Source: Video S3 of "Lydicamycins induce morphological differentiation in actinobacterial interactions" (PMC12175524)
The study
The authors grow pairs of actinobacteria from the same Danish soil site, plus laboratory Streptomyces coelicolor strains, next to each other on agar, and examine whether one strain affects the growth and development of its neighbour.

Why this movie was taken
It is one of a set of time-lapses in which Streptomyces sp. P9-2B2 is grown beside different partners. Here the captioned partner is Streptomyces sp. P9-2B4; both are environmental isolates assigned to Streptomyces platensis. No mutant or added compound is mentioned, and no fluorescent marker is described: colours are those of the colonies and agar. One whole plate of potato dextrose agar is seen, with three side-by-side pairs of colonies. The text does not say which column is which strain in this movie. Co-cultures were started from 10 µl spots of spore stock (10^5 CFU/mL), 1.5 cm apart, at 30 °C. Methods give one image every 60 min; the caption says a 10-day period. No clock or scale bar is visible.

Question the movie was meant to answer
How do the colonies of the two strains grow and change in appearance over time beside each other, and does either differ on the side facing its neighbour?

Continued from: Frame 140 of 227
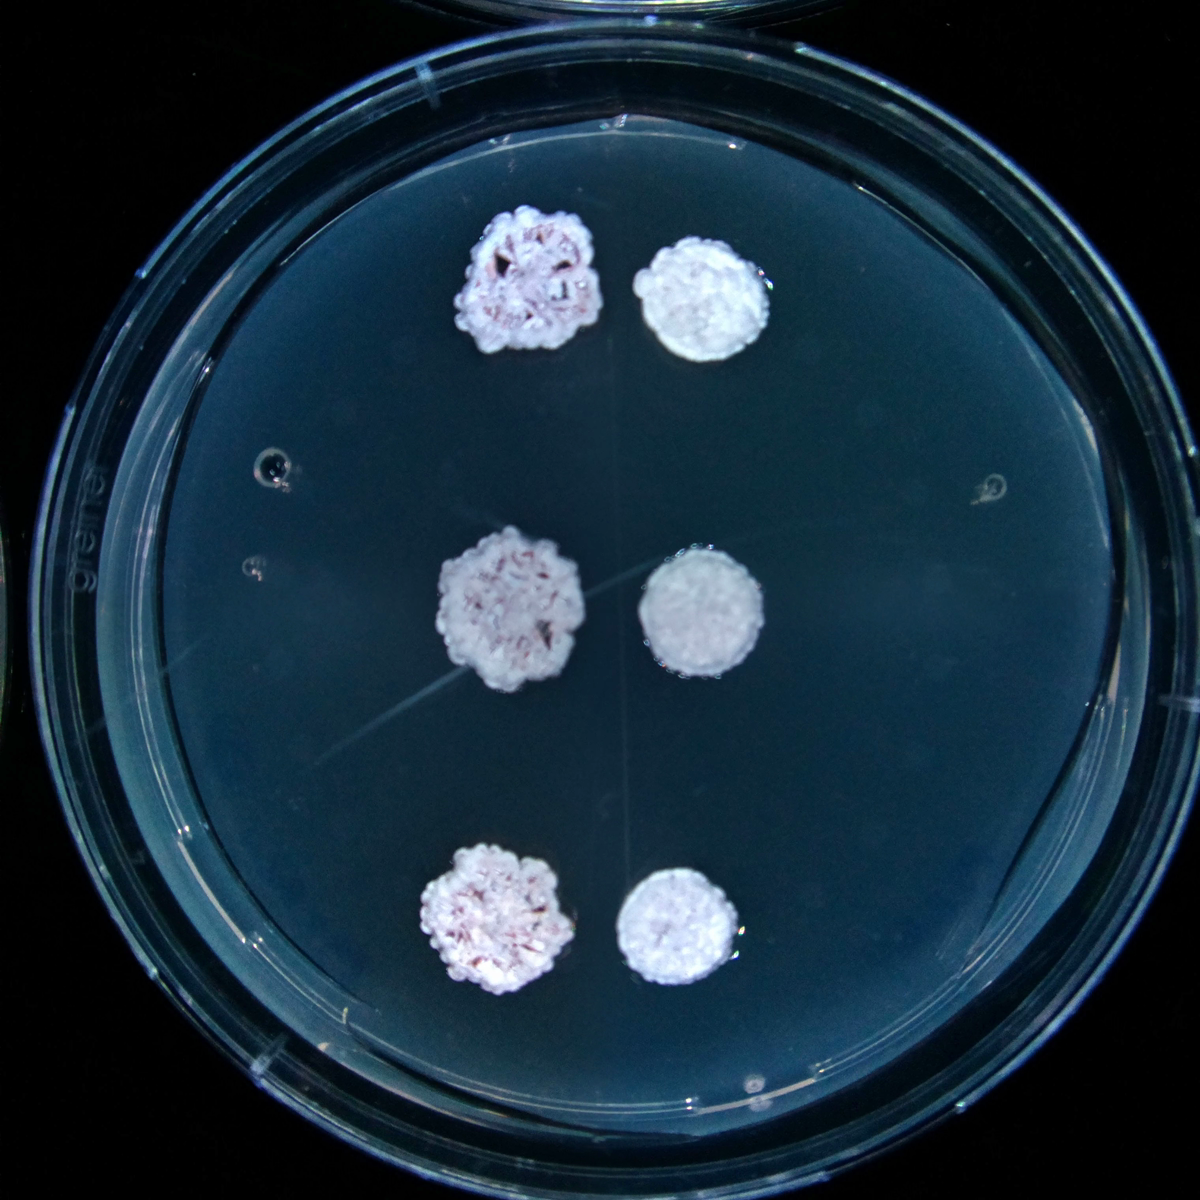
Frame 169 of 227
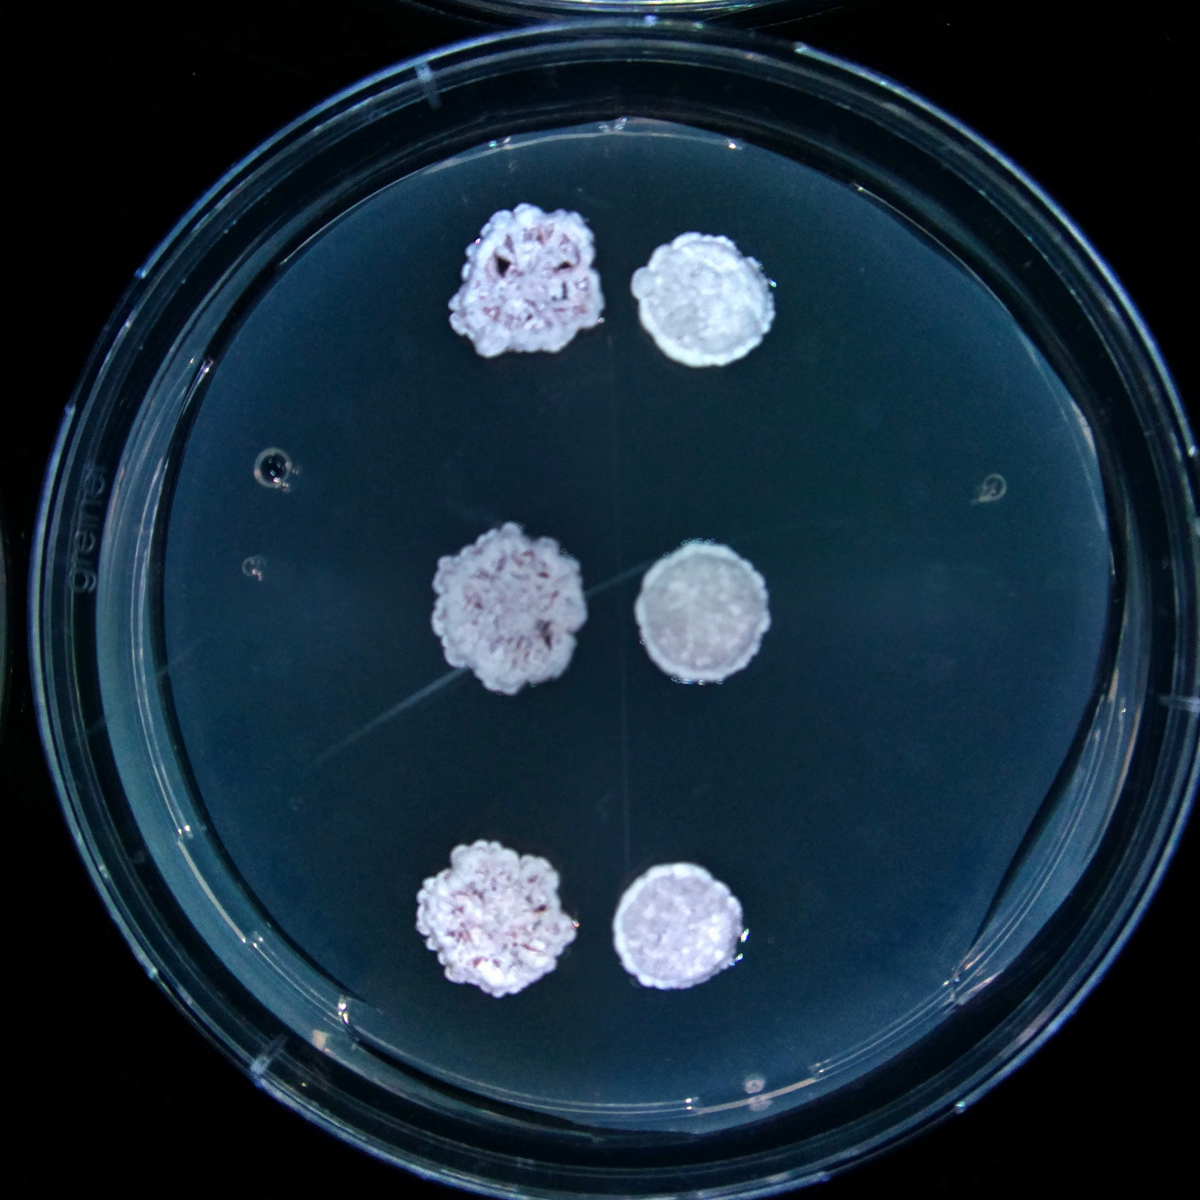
The right-column strain's development has become clearly zoned, with a grey, mottled interior inside a white rim, sharpest in the middle colony. All three interiors finish most of their dimming together by about 152-156 h. In the middle colony the darkest grey lies just inside the rim rather than at the centre, so the pattern is not simply the oldest aerial hyphae maturing first; mycelium present when greying began seems to have matured together, while later growth stays white. Thinning of the interior aerial layer remains possible. These colonies widen by about 8-10% over roughly 29 h, so mycelium still extends at the margin. Many marginal beads on the middle colony shrink or disappear as the white rim advances, probably because they are overgrown, reabsorbed or dried; the lower colony keeps its outer ones.

The left strain widens by only about 4-5%. Its reddish-brown creases persist without deepening, so pigment in the mat has probably levelled off, yet the surrounding agar goes on darkening, as if brown pigment keeps diffusing out.

Both strains now spread less toward each other: the left facing margins advance about a third to a half as far as the outer ones, and the right ones about 60-80% as far. Grey zones and rims still encircle the right colonies, so greying itself shows no directional signal.

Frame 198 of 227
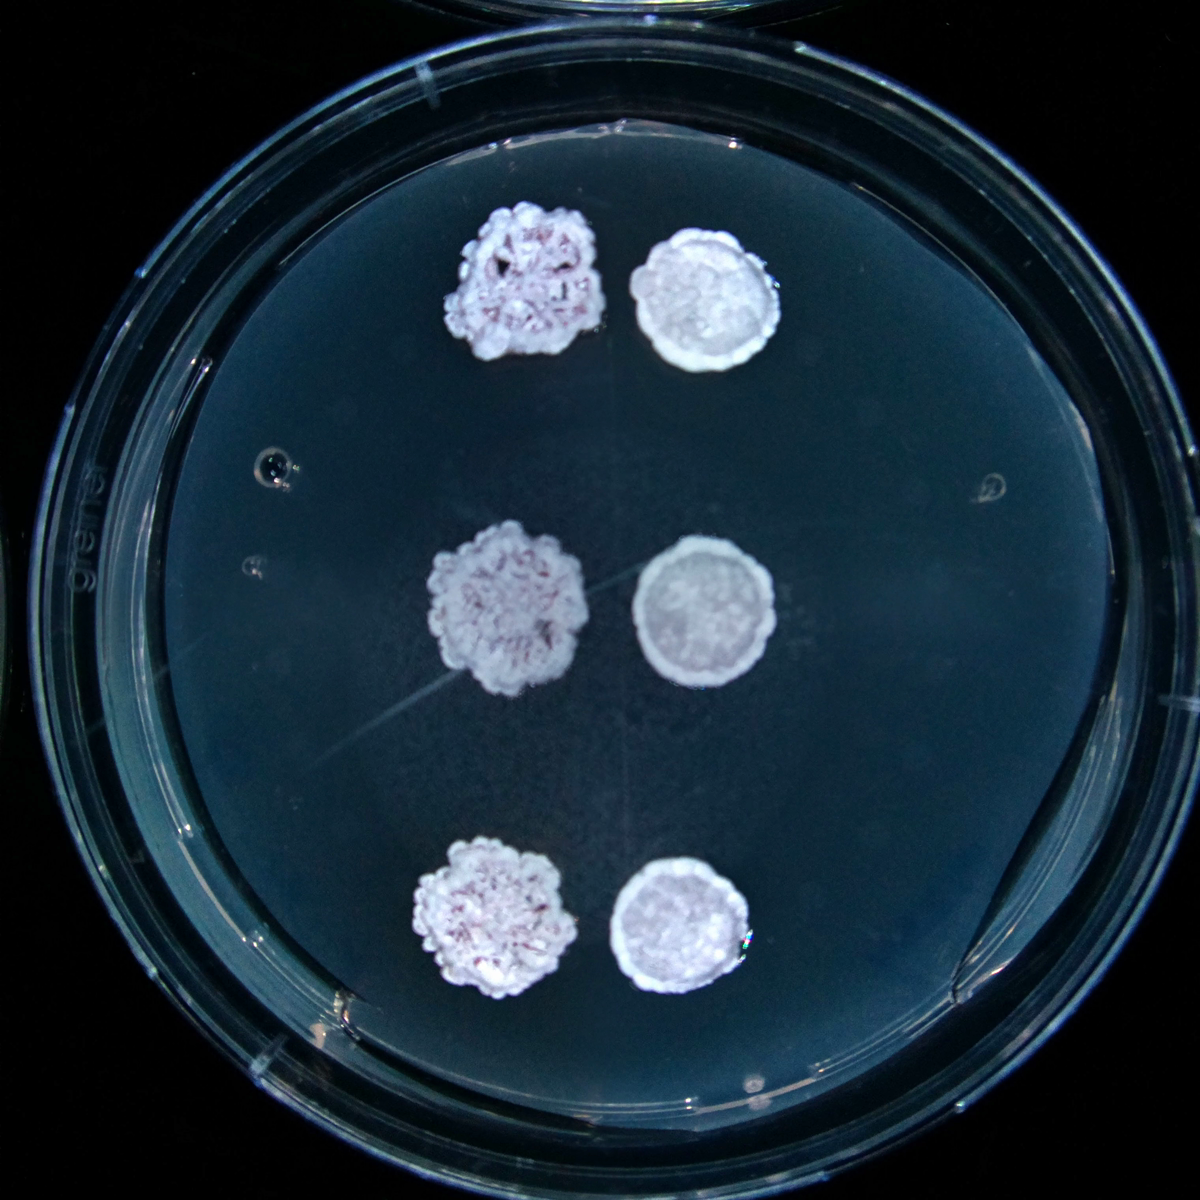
The right-column strain is still adding young mycelium around an interior that looks developmentally older. Its colonies widen gradually by about 7-8% over 29 h, and the white rim broadens while the grey zone hardly expands. If spore maturation is what greys it, the front should eventually follow outward. Whitening preceded greying by more than three days, so the rim may simply be too young, but a fixed boundary inherited from earlier growth would look the same. The middle colony has now lost its marginal beads, while the upper and lower ones keep some on their outer edges.

The left strain widens only about 3-4%, and its folds and reddish-brown creases hold steady, so pigment in the mat has probably plateaued. The agar around it keeps darkening faster than distant agar, which fits continued outward diffusion of a brown product.

The gaps narrow slightly without contact. In all three pairs both strains advance less toward the partner: the left facing margins move about a quarter to a third as far as the outer ones, the right about half as far. The asymmetry is now repeated and larger than the plate's drift, so mutual restraint is likely, through shared nutrient depletion or secreted inhibitors.

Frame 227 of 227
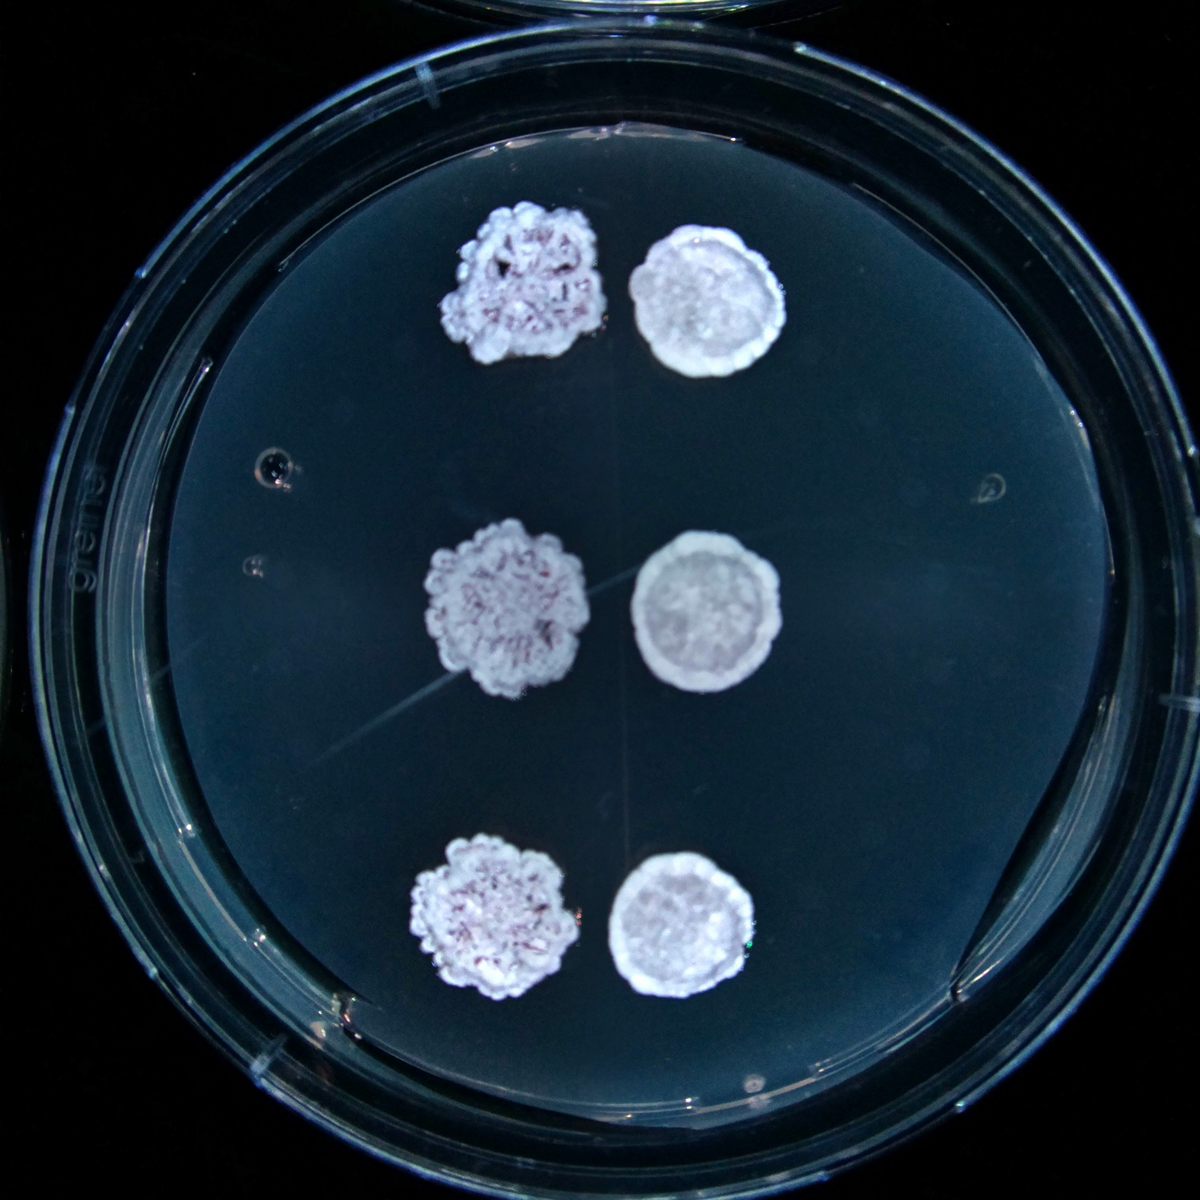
The right-column strain is still extending young mycelium after more than nine days, and its growth remains uneven. Its colonies widen by another 5-6% over 29 h, but in all three the outer margins advance two to three times as far as the facing ones, and the middle colony's white rim is thinner on the facing side. The left strain widens by only 2-3%, again more outward than toward the partner in at least two of the pairs, though such small steps blur the ratio. Depleted nutrients between partners or a diffusible inhibitor could cause this. A similar bias in P9-2B2 beside *Kitasatospora* partners suggests it is not specific to this neighbour.

The right strain's grey interior still hardly follows its broadening white rim, so the fixed boundary stays plausible. The left strain's reddish-brown creases persist and fade slightly. By now the agar around it has lost about a third of its early brightness, against about a fifth far away, which fits a brown product that has spread from these colonies. Reddish glints at the lower-left colony's facing edge, seen on and off since about 140 h, are now more numerous and may be pigmented exudate, though lighting may select them. The partners end separated, with distinct development but no facing-side change in aerial growth or greying.

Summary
About a thousand spores per spot germinated and merged into mycelial mats, visible from about 12-25 h. The two strains then divided their effort differently. The left-column strain led in vegetative growth and buckled into ridges, with dark openings from about 37 h. These features match P9-2B2 in the study's other movies, so the right column is probably P9-2B4. The right strain stayed compact and whitened from about 37 h (half-way at 43-45 h), as expected for air-trapping aerial hyphae; the left paled from about 50 h (half-way at 57-58 h). Spread continued in both, so reproductive growth coexisted with extending margins.

Reddish-brown colour built up in the left strain's creases from about 85 to 135 h, then plateaued or faded slightly. The agar around it darkened progressively, probably from a diffusing brown pigment. From about 117 h all three right interiors greyed together, probably from spore maturation, while a white rim kept widening. By 226 h (about 9.4 days) the right strain, spreading faster since about 100 h, had nearly caught up in width, and the partners remained separated by roughly half their 56 h gap.

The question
The movie answers this partly. It clearly shows two developmental courses: compact, early whitening, then grey with a white rim, versus folded, later whitening, reddish-brown and darkening its agar (frames 57, 109, 140, 227). A facing-side difference appears in growth only, and in both strains. Between frames 109 and 227, with the dish nearly stationary, the left strain's facing margins advanced about 40-60% as far as its outer ones and the right strain's about 55-75%, in all three pairs. The left bias appears by about 139 h; the right becomes regular later. Whitening, pigment and greying show no consistent facing-side change. P9-2B2 whitens within about 3-6 h of this time beside *Kitasatospora* partners and shows a similar growth bias there, so its schedule is mostly its own and the restraint is not specific to this neighbour. P9-2B4 has no solo control here, and nutrient competition cannot be separated from inhibition.

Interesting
1. The right strain's grey zone stays close to the colony's size at roughly 108-132 h (frames 109, 140, 227), and it greyed nearly all at once. Older parts of the rim should have matured by now if age alone mattered, so later mycelium may develop differently, perhaps under nutrient or water shortage. Fairly sure of the boundary, unsure of the cause. Test: electron microscopy and spore counts across it, with fresh medium supplied.

2. The left strain folds and opens dark windows before whitening, which could mean a stiff, anchored mat tearing under growth stress; drying agar might contribute. P9-2B2 alone does this too, so no partner is needed. Moderately sure. Test: cross-sections, varied agar stiffness and controlled humidity.

3. The left strain's reddish-brown creases and darkened agar suggest a substrate-mycelium pigment that diffuses out. In the study's movies the brown halo also surrounds P9-2B2 alone, and darker agar lies on its side when its column is swapped, so this partner is not required to induce it. Fairly sure of a diffusing product, unsure of its identity or role in the restraint. Test: extract and identify it from solo and paired colonies, and apply it to P9-2B4.

